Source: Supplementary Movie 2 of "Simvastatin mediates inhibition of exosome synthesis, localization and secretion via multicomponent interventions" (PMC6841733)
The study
The authors test whether simvastatin, a cholesterol-lowering drug, affects the formation and secretion of exosomes (small vesicles released by cells), using cultured cells and a mouse model of allergic airway inflammation.

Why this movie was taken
It is the treated half of a pair; Movie 1 shows untreated cells. Cultured cells transfected with CD63-EGFP were treated with simvastatin for 12 h, then recorded live by TIRF microscopy, which shows mainly fluorescence close to the coverslip-side plasma membrane. Green is CD63-EGFP, which marks CD63-positive compartments, taken by the authors as multivesicular bodies (MVBs). Single panel, one colour. The cell line is not stated for this movie (human lines used in the paper include BEAS-2B and H-1299), nor is the dose. The printed clock runs from 00:00.003 to 09:59.003, apparently min:s, so about 10 min, roughly 1.7 s apart. The scale bar reads 20000 µm, which cannot be right; treat the scale as unknown.

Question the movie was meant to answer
Where are CD63-positive compartments in the imaged layer of a simvastatin-treated cell, and how, if at all, do they move?

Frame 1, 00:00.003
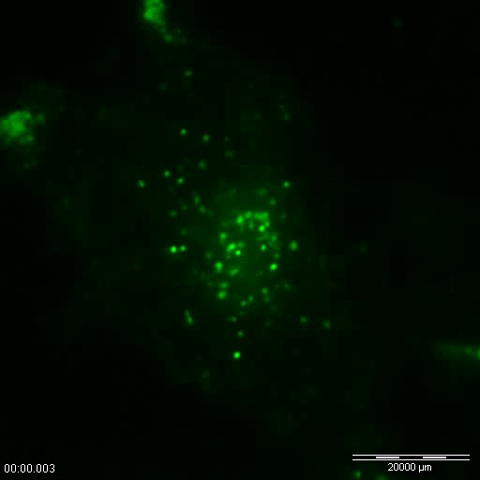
The central cell carries its CD63-EGFP in dozens of separate compartments. CD63 is a tetraspanin of late endosomes, lysosomes and multivesicular bodies (MVBs), so each spot may be any of these. In an MVB, the membrane buds inward to form internal vesicles. Motors carry the organelle along microtubules, dynein toward the cell centre and kinesins outward. It then either fuses with lysosomes or, with help from Rabs such as Rab27, docks at the plasma membrane and releases its vesicles as exosomes. Simvastatin blocks HMG-CoA reductase, lowering cholesterol and the isoprenoids that anchor Rabs to membranes, so it could disturb several of these steps. The movie asks where the compartments lie after 12 h of drug, and whether they move.

At the start, the compartments are crowded in the middle of the cell, probably near or beneath the nucleus, with a sparser set scattered outward, more of them on one flank. Their differing brightness could reflect CD63 content or distance from the coverslip, and the faint haze is probably diffuse membrane or out-of-plane signal. Neighbouring cells hold denser, unresolved CD63 masses. One frame cannot show motion or docking, and without the untreated cell this pattern cannot be credited to simvastatin.

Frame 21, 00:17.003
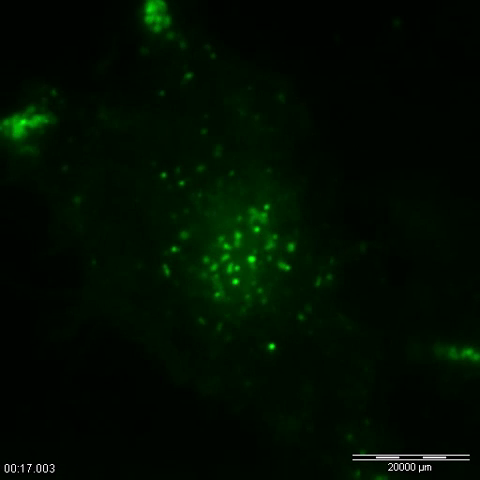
The treated cell is still moving its CD63-positive compartments, in short runs separated by pauses rather than as a steady drift. An elongated compartment travelled quickly along the cell's flank during the first several seconds, keeping about the same distance from the centre, then parked near a pair that had barely moved for 10 s. A bright compartment at the edge of the spotted area crept for about 10 s, then jumped sideways within about 4 s and nearly stopped. Another, long held at the rim of the central group, then appears to have slid inward.

This stop-and-go pattern, differing between neighbours, fits motors engaging and releasing microtubules, with pauses from tethering or opposing motors; the whole cell shifting would move them together. Motor-driven transport therefore probably persists after 12 h of simvastatin, though perhaps at an altered rate. The central group reshuffles without dispersing. Compartments that fade or appear may be changing depth in the thin imaged layer, so a lost spot is not evidence of exosome release.

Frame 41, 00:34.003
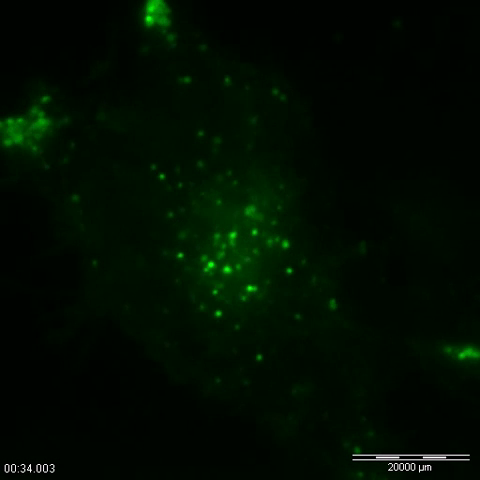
The treated cell keeps alternating between transport and holding, and compartments on opposite flanks do so independently. The elongated compartment that had parked on one flank stayed until about 28 s, then restarted, now moving inward, and was lost by 34 s. On the opposite flank, a different elongated compartment covered most of an outward run in about 2 s (25–27 s), then changed orientation at its stop with little net travel. The isolated bright compartment beyond the central group shifted between 20 and 24 s, dimmed, then stayed put for 10 s. Such restarts fit motors re-engaging microtubules, or a tether releasing; either way, a stop need not mean docking for secretion.

Other compartments hardly moved, so the cell itself is not sliding. One elongated compartment beside the central group faded by 24 s, and a rounder one stood at almost the same place by 27 s. Probably it left and re-entered the imaged layer, or another replaced it; neither requires exosome release. A neighbour's mass now partly resolves into separate compartments.

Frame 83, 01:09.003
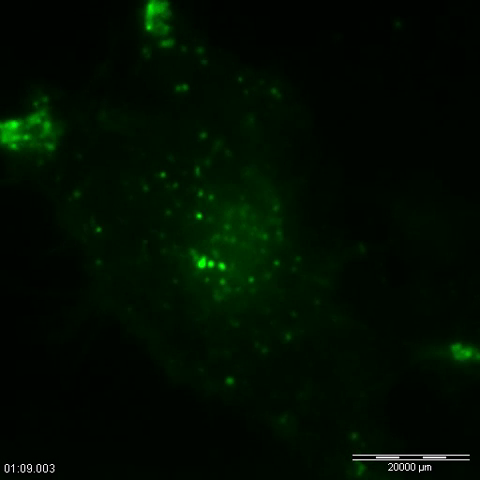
The treated cell is gathering some CD63-positive compartments together while the rest of the central group becomes fainter. Two bright compartments in that group held almost still, and by 57 s an elongated one had appeared at the group's edge. By 1:04 a very bright compartment, probably the same one, sat against the held pair, and the row then stayed put to 1:09. Microtubule delivery followed by tethering would fit. Late endosomes and lysosomes do contact and fuse in other cells, but the row stays resolved, so fusion is unproven.

The elongated flank compartment edged inward by 40 s. A similar one stood nearer the group at 50 s, suggesting that its transport reversed.

Below the group, another compartment became prominent by 45 s and held for about 24 s, long enough for tethering, though without evidence of secretion. Neighbouring cells stay bright, so bleaching alone cannot explain the central dimming; compartments probably left the imaged layer.

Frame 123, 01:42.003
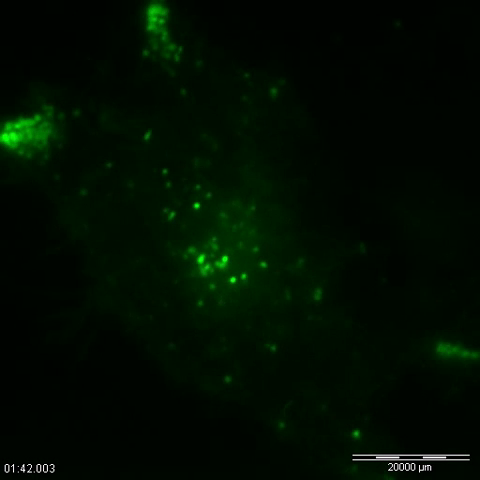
The treated cell keeps its central compartments together but not fixed, and the gathering grows. The row of three loosened by 1:20 as its members shifted separately, yet they stayed near one another to 1:30. More CD63-positive compartments stood beside them by 1:37. One, first seen just outside the group at 1:33, moved inward over about 3 s and became a bright member at its lower edge, so short-range transport supplies at least some newcomers; others may have risen into the imaged layer. Flexible tethering, or motors converging on a common microtubule region, would fit; fusion still finds no support.

The isolated compartment above the group moved outward mostly before 1:20, then held for about 20 s. The compartment far below has held for nearly a minute. It is dimmer now, but no burst suggesting secretion is visible. An elongated compartment on the flank appeared only after 1:37, so arrivals can take under 5 s.

Neighbours also redistribute CD63: one spreads compartments out from its mass, and another extends its mass into a strand, probably transport within a narrow process or movement of the process itself.

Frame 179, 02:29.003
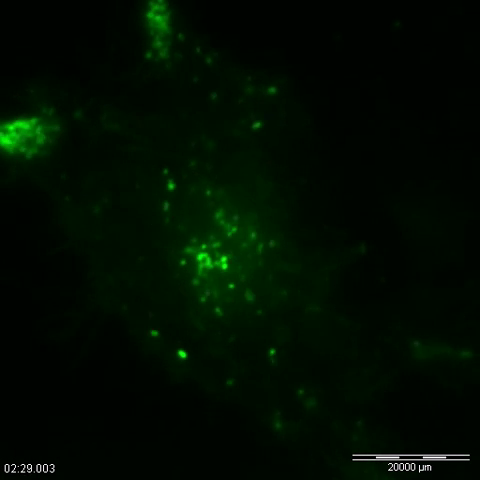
The treated cell keeps accumulating CD63-positive compartments at its centre while a few in the periphery arrive, hold and leave. The central group was sparse at 1:50–1:57, then became brighter and more crowded from 2:05 and was a tight, still partly resolved cluster by 2:29. This recovery strengthens the idea that the earlier dimming was compartments leaving the imaged layer, not bleaching. Inward transport probably contributes, but several may simply have risen into view together, or focus shifted slightly.

A bright compartment on one flank held from 1:50 to 2:20, creeping slightly inward, and was gone by 2:29. Another, first seen near the cell's lower edge at 1:57, moved a short way along the margin by 2:05 and then stayed for about 24 s. The dim one farther down the cell did not leave its place in the whole interval, and has now been there since about 0:45. Such holds fit tethering near the membrane, perhaps docking, but a loss could equally be rapid transport or a depth change; no spreading burst is resolved that would suggest fusion.

One neighbour's strand faded while the other neighbours stayed bright, so its process or contents probably shifted.

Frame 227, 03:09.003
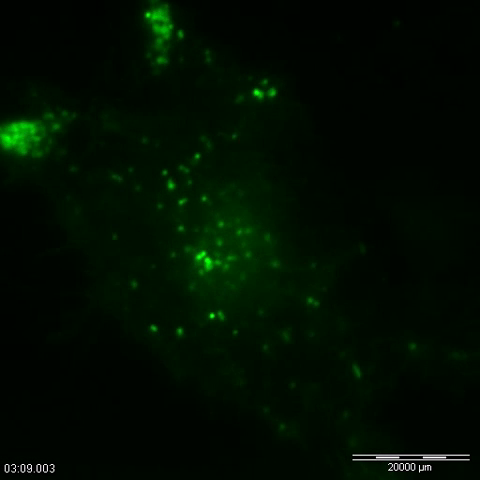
The treated cell is shifting its balance from the central cluster toward a wider scatter. The cluster stayed tight to about 2:55, then thinned, while CD63-positive compartments multiplied on the flank facing the neighbours and gathered into a bright trio near the upper edge. Outward, probably kinesin-driven transport would fit, but compartments rising into the imaged layer could contribute.

Holding still dominates between moves. One elongated flank compartment made a short run by 2:42 and then held for about 27 s beside another that barely moved throughout.

The bright compartment held near the lower edge dimmed between 2:35 and 2:42, then appears to have moved inward in steps. If so, its hold ended in release and transport rather than exosome secretion. Another below the cluster brightened to 2:49, then nearly vanished between 2:55 and 3:02, leaving only faint signal; this could be fusion, departure or a depth change, with no spreading burst seen to decide. Meanwhile a bright compartment appeared beside a dimmer one nearer the centre by 3:02, and the pair stayed separate.

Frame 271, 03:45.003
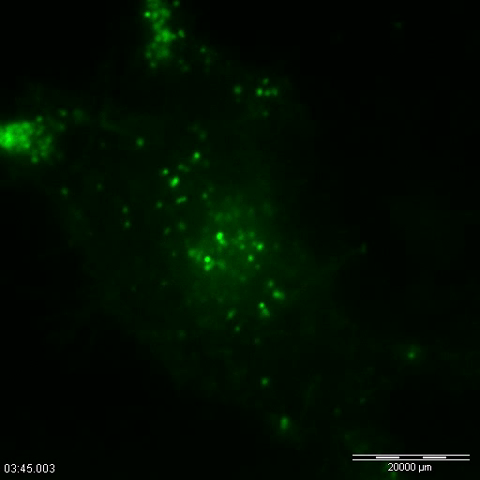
The treated cell keeps exchanging its CD63-positive compartments between centre and periphery, and the wider scatter noted earlier persists while the central cluster comes apart. The tight cluster loosened by 3:27 into a broken arc; a bright compartment stood out in it by 3:45. A small new group formed beside it, on the outer flank, from about 3:27, through short-range transport or compartments rising into the imaged layer.

Long holds again ended in different ways. Of the pair below the cluster, the bright member vanished between 3:14 and 3:20 while its partner stayed and then crept sideways, so the loss was local rather than a focus shift. The elongated flank compartment held to 3:20, turned and shifted inward by 3:27, then was lost. Near the lower edge, the bright compartment held to 3:30, then dimmed in place within about 4 s to a faint remnant. A separate one closer to the margin brightened as that happened, slid along the margin in steps and was lost by 3:44. Exosome release remains possible for the dimming, but no spreading burst is resolved.

Several compartments above the cluster hardly moved throughout, suggesting tethering persists alongside transport.

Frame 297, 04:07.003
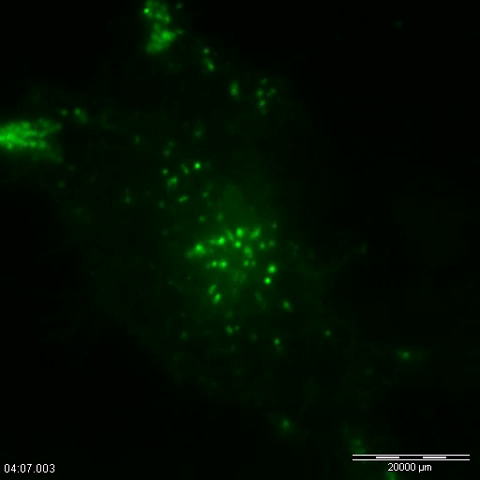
The treated cell refills its central group with CD63-positive compartments, repeating the earlier cycle of thinning and gathering. The two bright members faded by 3:54, then many compartments emerged from 3:57 and the group was bright and crowded by 4:04. Compartments above the group stayed steady, so a shift in focus of the whole field is unlikely. Inward transport probably contributes, along with compartments rising into the imaged layer.

Some paths can be followed. A bright compartment above the group stepped inward by 3:49, then held for 18 s. Below the group, an elongated one appeared by 3:49, moved toward the group by 3:54 and slowed almost to a stop; another stood beside it by 4:04. An elongated compartment on the lower flank crept outward to about 4:01; one like it then stood slightly nearer the group at 4:05 and had nearly faded by 4:07, without a spreading burst, so it may have reversed.

One elongated compartment within the group stayed put from 3:54 to 4:07, so its shape is not motion blur; it may be a tubule or two touching organelles. Between 4:04 and 4:07, one neighbour's mass became streaked, perhaps through rapid transport along aligned microtubules or stretching of that cell's own edge.

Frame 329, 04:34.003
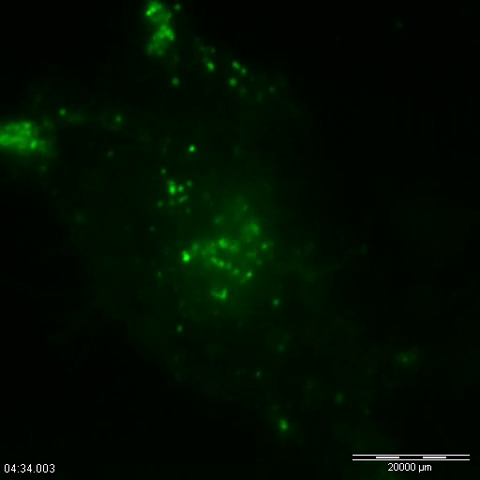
The treated cell is loosening its central group again, but this time the group dims in place instead of visibly scattering. Its CD63-positive compartments stayed bright to about 4:20, then faded unevenly toward 4:34, while a compartment at the group's outer edge became its brightest member by 4:30. Local depth changes therefore seem likelier than a loss of focus or bleaching.

Holding and rapid departure sit side by side. Two bright compartments on the group's opposite edge dimmed and shifted slightly inward together by 4:09, and were lost by about 4:12 while those nearby remained. Their joint shift favours movement out of the imaged layer over release, and no burst is resolved. A slender, tilted compartment within the group kept its place and angle until 4:30, strengthening the tubule or touching-organelle reading. Below the group, a pair stayed put, changing shape until it looked like one curved structure by 4:34: close contact, perhaps tethering, with fusion unproven.

Above the group, compartments gathered around a bright member beside a steady rim compartment, so clustering is not confined to the centre. The neighbour's streaks became compact again, so that alignment was transient.

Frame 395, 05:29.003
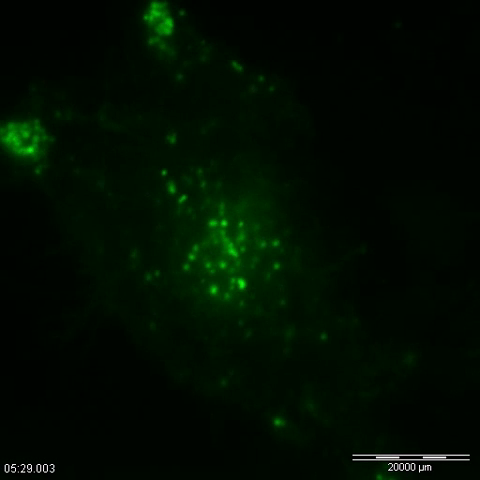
The treated cell refills its centre for a third time, but now spreads its CD63-positive compartments into a broad, well-resolved array. A few bright members dominated to 4:52, many more appeared by 5:00, and by 5:29 they were dispersed, with bright ones at the lower rim. Short-range transport and compartments rising into the imaged layer would both fit. A neighbour's mass also resolves better, so a slight focus change may add to this.

The gathering above the centre was temporary: by 5:10 it had thinned to a row of three, which then held for about 20 s. The curved structure below the centre gave way to a single elongated compartment by 4:52, through separation, partial departure or possibly fusion.

The isolated compartment above stepped inward in a single move by 4:52, held its new place for about 35 s and was lost within about 2 s, by 5:29. Another had arrived farther out by 5:24, while it was still in place, so this was a loss and not a run outward. The compartment near the lower edge barely moved in 55 s, fitting stable tethering without visible secretion.

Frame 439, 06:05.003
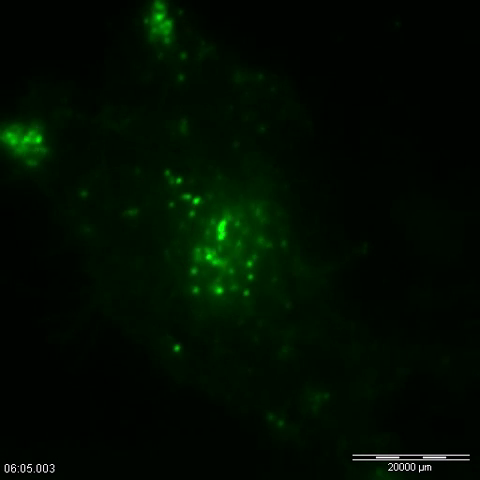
The treated cell draws its dispersed central CD63-positive compartments back into clusters, while flank compartments keep moving independently. The centre faded by 5:40 and recovered by 5:47. Compartments on the flank and near the lower edge dimmed too, so a brief focus change may explain part of this dip. Between 6:00 and 6:05 a bright, beaded, elongated structure formed in the upper centre. It is probably several touching compartments brought together by short-range transport; fusion is unproven.

Above the centre, the row of three largely held to 6:00, and others joined it, including a bright one by 6:00. This gathering site therefore persists or re-forms, perhaps around tethered members.

On the flank, one compartment crept until 5:47, then apparently ran outward by 5:54. Another lingered, faded, and probably reappeared farther along the cell margin by 6:05, so its loss from view was probably not secretion. The long-held lower-edge compartment dimmed in place and now resolves into two, suggesting touching organelles or separation. No spreading burst is visible.

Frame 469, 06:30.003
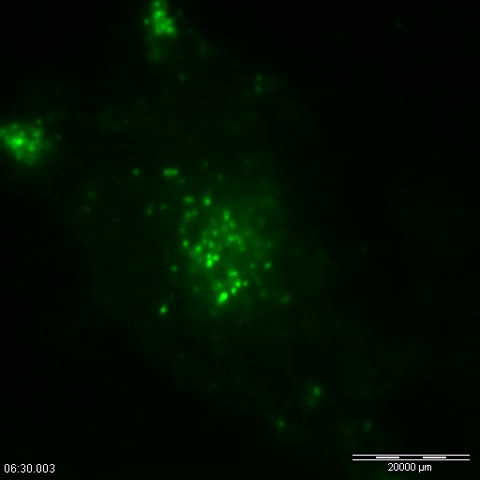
The treated cell's clusters of CD63-positive compartments come apart again, returning the centre to a crowded, well-resolved array. The beaded structure broke into separate spots by 6:10, supporting brief contact rather than fusion. A bright convergence lower in the group at 6:14–6:17 likewise resolved by 6:22. At the lower rim, compartments then drew closer around a bright member that moved slightly outward by 6:30, probably through short motor-driven runs and loose tethering.

Immediate neighbours behave differently. Above the group, one compartment barely moved while its partner crept inward, mostly from 6:10 to 6:17, then nearly stopped, so local motors or tethers must act on individual organelles. Farther out, an elongated structure formed by 6:27, either touching compartments or a single tubule.

The isolated compartment below the group dimmed by 6:07, apparently shifted back along the cell margin by 6:10, and faded to a diffuse patch by 6:14. Transport combined with sinking out of the imaged layer explains this better than release where it had stood. At the lower edge, one of the pair disappeared by 6:27 while the other stayed, consistent with separate organelles.

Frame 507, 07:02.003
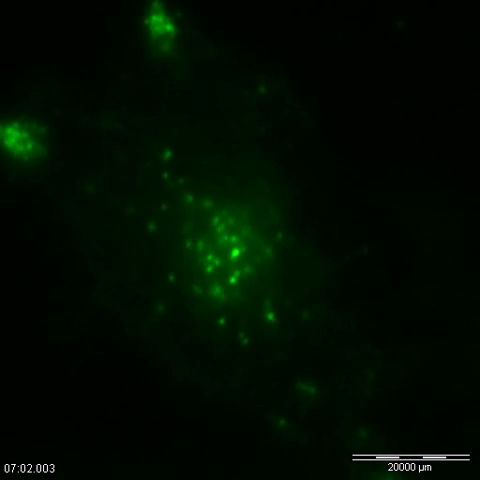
The treated cell's CD63-positive compartments dim and blur in the centre, on the flanks and in the neighbours from about 6:45 to 7:02. A focus shift probably accounts for much of this, since the dimming is shared by separate cells. It cannot explain everything: one central compartment held its place from 6:47 and became the group's brightest.

The bright lower-rim compartment held to about 7:00, losing brightness in steps, then dropped abruptly to a diffuse patch by 7:02. Signal did not spread around it as it dimmed, so withdrawal from the imaged layer fits better than release. Below it, a compartment appeared by 6:40 and stayed put for 22 s while brightening, probably tethered and settling closer to the coverslip. Farther out, an elongated one crept outward, and a bright one with an inward-pointing tail appeared between 6:50 and 6:57, perhaps delivered by a quick run; its starting point is not visible.

Above the group, the elongated structure gave way to a rounded compartment by 6:35, so it was short-lived. By 6:57 several compartments lined up outward from the group, possibly along shared microtubules.

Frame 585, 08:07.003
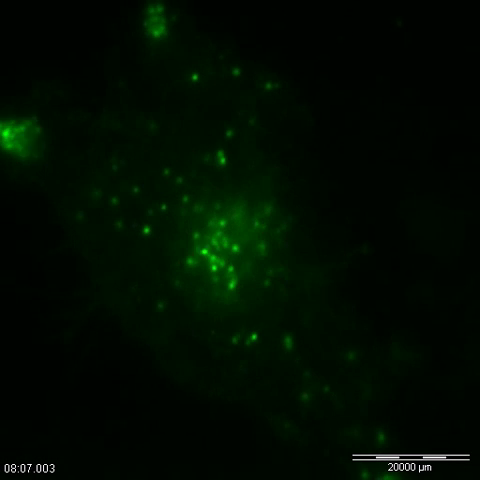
The treated cell's CD63-positive compartments come back into clear view after a blurred spell. Central and flank compartments, and a neighbour's mass, were all fainter or less sharp from about 7:00 to 7:45, then resolved again by 8:07, so a focus shift probably explains much of the change. The periphery began to recover while the centre was still haziest, near 7:40, and one held compartment below the group stayed sharp throughout, so local depth changes probably contribute too. By 7:57 bright central members formed a row, perhaps along a shared microtubule, but the row had broken up by 8:07.

Stable holding is clearest outside the group. Three compartments in the outward line barely moved from 7:14 to 8:07, while the bright outermost one was lost by 7:45; such stillness favours tethering over active travel along a track. Above the group, a compartment appeared by 7:34 and gained a touching partner by 7:45, and the pair stayed together for about 22 s, fusion unproven.

The compartment below the group held until 7:57, over a minute in all, then was gone by 8:07; the tailed one vanished by 7:14. Rapid departure, withdrawal or release could explain either, with no burst resolved. The lower flank emptied by 7:24–7:34, then gained several compartments by 7:45, through transport or rising into the imaged layer.

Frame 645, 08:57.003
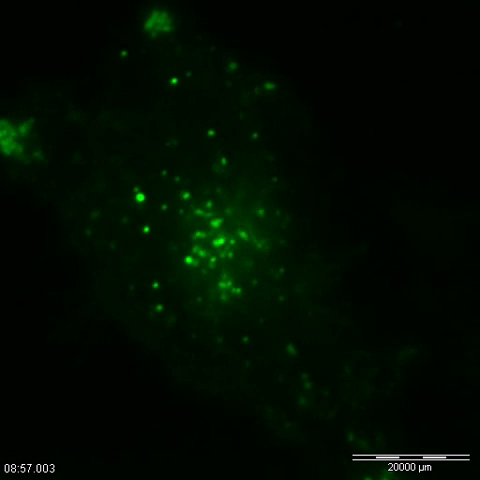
The treated cell is loading its flank with bright CD63-positive compartments that then mostly hold, while its centre regathers. Two appeared there by 8:24. One shifted inward by 8:32, then stayed about 25 s beside a dimmer compartment and became the flank's brightest. The other crept along the flank, neither clearly toward nor away from the centre, and moved faster after 8:49. A third beside them hardly moved for the full 50 s, so these motions are local. Quick delivery or rising into the imaged layer, followed by tethering, would fit; no burst suggests secretion.

Near the upper edge, one compartment crept one way to 8:32, paused, then apparently ran back past its start by 8:57, as expected if opposing motors alternate.

The touching pair above the group separated and reshuffled with others; by 8:49 one held while a bright compartment stood farther out, supporting contact rather than fusion. The centre became brighter and more crowded by 8:49, with some partly elongated structures that are probably touching compartments, while one rim member held from 8:32.

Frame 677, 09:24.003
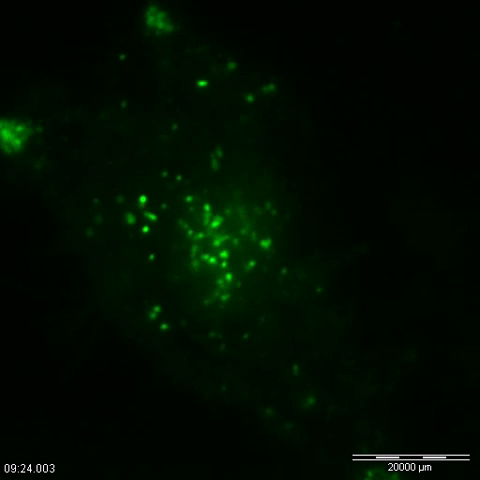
The treated cell goes on gathering CD63-positive compartments on its flank, where transport and holding sit side by side. Two bright ones barely moved for 27 s. A neighbour below them ran back along the flank between 9:03 and 9:07, reversing its earlier drift, stepped partway back by 9:11, returned by 9:14, then held and dimmed. Opposing motors or an elastic tether would fit. Another appeared beside them by 9:07 and stayed, and an elongated one joined after 9:20.

Near the upper edge, one bright compartment dimmed and was lost while a different one, first visible by 9:10, shifted sideways by 9:14 and held; this is replacement, not a single move. Above the group, a bright compartment did not vanish on the spot: from about 9:02 it moved inward in steps until it stood against a group of compartments by 9:06, and by 9:07 it could no longer be told apart. Transport into contact, or a final change of depth, explains this without release.

The centre's elongated structures gave way to more separate spots by 9:14–9:20, again favouring contact over fusion. The long-held rim member faded by 9:20, while a compartment on the opposite side, bright from 9:07, held.

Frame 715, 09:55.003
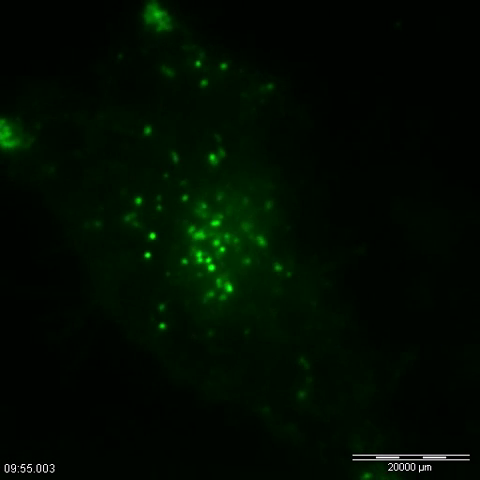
The treated cell hands CD63-positive compartments from flank to centre while others hold, so stop-and-go transport continues to the movie's end. The elongated compartment that had just joined the flank left: by 9:29 elongated compartments formed a line into the central group, and one stood at its edge by 9:34. Inward, probably dynein-driven runs along a shared microtubule path would fit. The line had broken by 9:40.

Two bright neighbours held meanwhile; one crept throughout, but the other shifted inward mostly after 9:50, so even long stops can end. Below them a bright compartment appeared between 9:44 and 9:50 and stayed put. Near the lower edge, one compartment barely moved for 31 s, while one of the pair beside it faded; release remains possible, but no burst is resolved.

Compartments also appeared and held near the upper edge. Transport clearly persists after simvastatin; whether its rate or distribution is altered needs the untreated cell.

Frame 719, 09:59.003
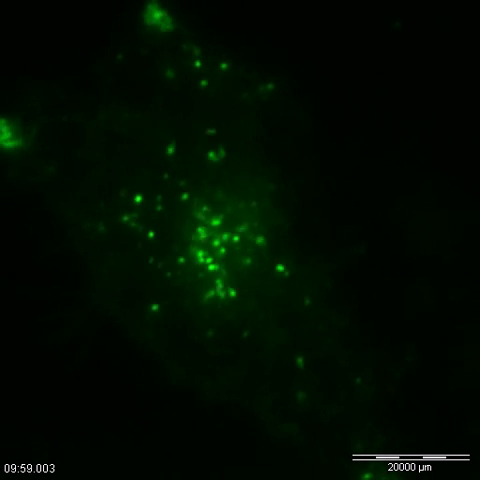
The treated cell ends the movie still moving, holding and losing CD63-positive compartments. On the flank, one bright member shifted inward by 9:57, then was lost by 9:59, leaving only faint signal, while the one just above it crept only slightly. Below, one of a pair vanished by 9:57 and the other crept outward. Above the group, a compartment moved steadily outward while a farther one stepped outward and disappeared. Short motor-driven runs, depth changes or, for the losses, release would fit. No spreading burst is resolved, but in HeLa cells CD63-pHluorin stayed as a spot for about 107 s on average after fusion [PMC5839777], so a missing burst does not exclude release.

The central group kept most of its members nearly in place, and one at its outer edge brightened with little displacement, probably settling closer to the coverslip.

Across ten minutes, compartments stayed concentrated centrally with a changing peripheral set, moving in a stop-and-go pattern compatible with motors and tethers; one above the centre stayed within about two of its own widths throughout. This shows transport after simvastatin, but neither secretion nor a drug effect without the untreated cell.

